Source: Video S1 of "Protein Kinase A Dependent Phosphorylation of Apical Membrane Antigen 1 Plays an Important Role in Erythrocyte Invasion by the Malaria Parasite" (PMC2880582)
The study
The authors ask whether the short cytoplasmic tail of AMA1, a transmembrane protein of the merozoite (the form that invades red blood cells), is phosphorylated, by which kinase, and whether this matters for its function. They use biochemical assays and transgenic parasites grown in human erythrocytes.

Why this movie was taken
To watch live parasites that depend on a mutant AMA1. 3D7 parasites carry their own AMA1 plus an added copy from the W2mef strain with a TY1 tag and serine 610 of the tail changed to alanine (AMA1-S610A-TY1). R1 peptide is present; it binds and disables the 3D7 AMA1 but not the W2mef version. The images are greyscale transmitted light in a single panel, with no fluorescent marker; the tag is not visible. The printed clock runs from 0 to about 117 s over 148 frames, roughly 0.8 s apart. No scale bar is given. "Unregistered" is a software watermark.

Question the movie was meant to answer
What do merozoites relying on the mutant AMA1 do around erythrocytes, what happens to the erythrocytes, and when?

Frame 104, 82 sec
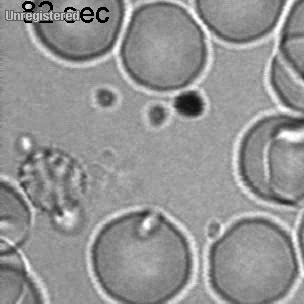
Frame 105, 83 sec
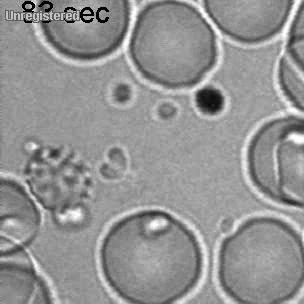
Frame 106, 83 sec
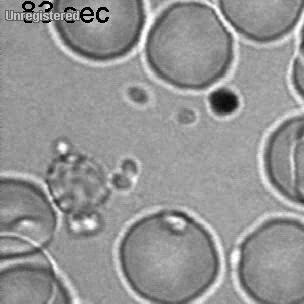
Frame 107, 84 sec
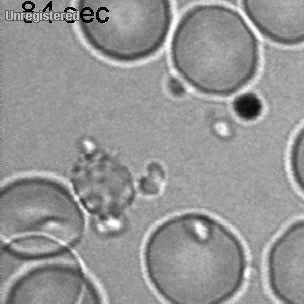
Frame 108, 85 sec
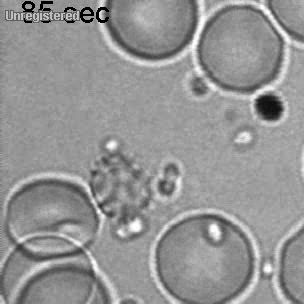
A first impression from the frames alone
A merozoite stays at one cell for about 40 s, twice moves deep over the face and returns, then ends as a two-lobed body across the margin. Seen: the body is present from about 75 s, lies well over the face at 78-79 and 90-91 s, and returns toward the rim each time. From about 100 s it stays near one rim site apart from being hidden at 107 s. At 110-117 s it looks elongated or two-lobed across the margin. The host stays smooth. Established: normal entry takes about ten seconds and narrows the merozoite at the junction. Inference: after a phase of tethered pivoting, the parasite may have formed a stalled or abortive junction. Two merozoites, or one parasite plus a raised membrane collar, could look the same. The passage from mobile to fixed contact could mark where the mutant-dependent process fails.

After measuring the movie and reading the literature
Parasites linger on a red cell without entering
In one movie, one or more malaria parasites stay on one red blood cell for tens of seconds with no visible entry, but the contact point keeps shifting and the final two-lobed shape cannot be told apart from one bright particle, or two parasites, lying across the cell's dark edge.

What could not be tested comes first. This is one site on one red cell in one movie, in one transmitted-light plane. There is no z-stack, no junction label and no control movie, so depth, junction formation and the role of the mutation are untested. My test of whether the final body is one or two lacked power.

To enter a red cell, a merozoite attaches, turns its tip to the membrane and slides in through a tight junction. The first reader proposed that one merozoite pivots on a tether, becomes fixed about 100 s into the movie, and ends two-lobed across the cell edge, perhaps at a stalled junction.

The lingering is seen. Bright material stays on the upper part of this smooth cell through frames 92-148, apart from about three frames hidden by the pigment body. It moves deep over the face twice, 27-29 px inside the rim at frames 99-101 and 24-28 px at 113-116, and returns each time.

The features pointing to a junction are weak. The starting object is probably not one parasite: two or three bodies crowd this rim at frames 85-94, one drifts away, and the rest is two-part well inside the face at 97-103, 23-30 px long against 13-17 px for free bright bodies. Against me, it later measures 9-16 px, and no second body is seen leaving. The contact is not fixed: it sits at 81-89 degrees in frames 123-130 and 107-119 in frames 142-148. Against me again, it is fairly steady within each of those 5-6 s spells, and the pigment body touches or covers the site during the shift. Host rotation is not obvious, but the landmark is weak.

The final outer lobe lies in the bright halo just outside the rim. One synthetic body laid across a clean rim also shows two peaks, so two lobes are not evidence of a waist. Yet two synthetic bodies look similar after rim subtraction, and the real lobes are at least as close to two as to one. The shape is undecided.

I favour attachment of a small cluster without visible entry (about 65%), over a single tethered parasite (20%) or stalled junction (10%).

The paper states the general result: attachment and echinocytosis, arrested after re-orientation as with R1. Its Figure S2 legend describes the neighbouring crenated cell. An earlier study filmed the same arrest under R1, and inhibitor work describes embedded or long-attached merozoites that never enter. What remains new is only a description of this contact.

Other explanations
(a) One merozoite tethered and pivoting, later steady apical contact without a junction (known R1-type arrest), about 20%. For: late body is single-sized; matches published arrest. Against: the 23-30 px two-part shape at 97-103.
(b) Stalled or abortive junction, about 10%. For: body across a slightly peaked rim at 124-133, steady over 123-130 and 142-148, raw lobes with a gap. Against: contact shifts 25-30 deg; a double peak arises from one plain body on a rim; no junction marker. Not excluded: the pigment body could have shifted the host or pushed the parasite.
(c) Raised collar or ejected material as the outer lobe, about 5%: not resolvable in one plane.
(d) Passive drift or pushing by the pigment body, able to add to any of these. For: it touches the site at 127-134 and covers it at 135-137, as contact shifts. Against: excursions at 97-101 and 113-116 come before.

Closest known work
PMC2654807 (passages opened), nearest: live video of 3D7 or AMA1-3D7-GFP merozoites under R1, which attach, reorient and push forward but do not enter, while echinocytosis still occurs; in normal entry reorientation takes under 8 s and invasion is complete after 12-16 s. Same: attachment without entry when AMA1 function is lost. Differs: R1-blocked AMA1 rather than S610A; no two-lobed body in the passages read.
PMC4344246 (passages opened): in RON2 peptide some merozoites seem to embed yet fail to form rings; R1 permits echinocytosis but not junction formation or invasion; with anti-basigin many stayed attached to the end of filming. Differs: inhibitors, not a tail mutant.
PMC7723409 (passages opened): AMA1 or SUB2 loss gives abortive interaction and host lysis. Differs: no lysis seen here.
PMC9712106 (passages opened): without PCRCR function, repeated deformation then detachment; an earlier step.
Left as new: only the unremarked description of this one contact; no new mechanism.

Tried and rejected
Rim subtraction was first read as showing a single final body; the synthetic control shows it cannot separate one from two, so that claim is withdrawn. Its open-background positive control (a pair off the crenated cell, deep gap 105-10-106 at frame 113) was spaced 16-18 px and not on a rim, so it was too easy. A broad segmentation on the host was contaminated by rim and pigment and replaced by a bright threshold. Host rotation was tested by rim-shape kymograph: none obvious, weak landmark. Contact angle was repeated with an upper-arc refit because the host is cut off by the frame late on: same shift. Merozoites on another cell's rim overlap too much for a clean single-body control. Literature searches match titles and abstracts only and gave no report of a two-lobed stalled body.

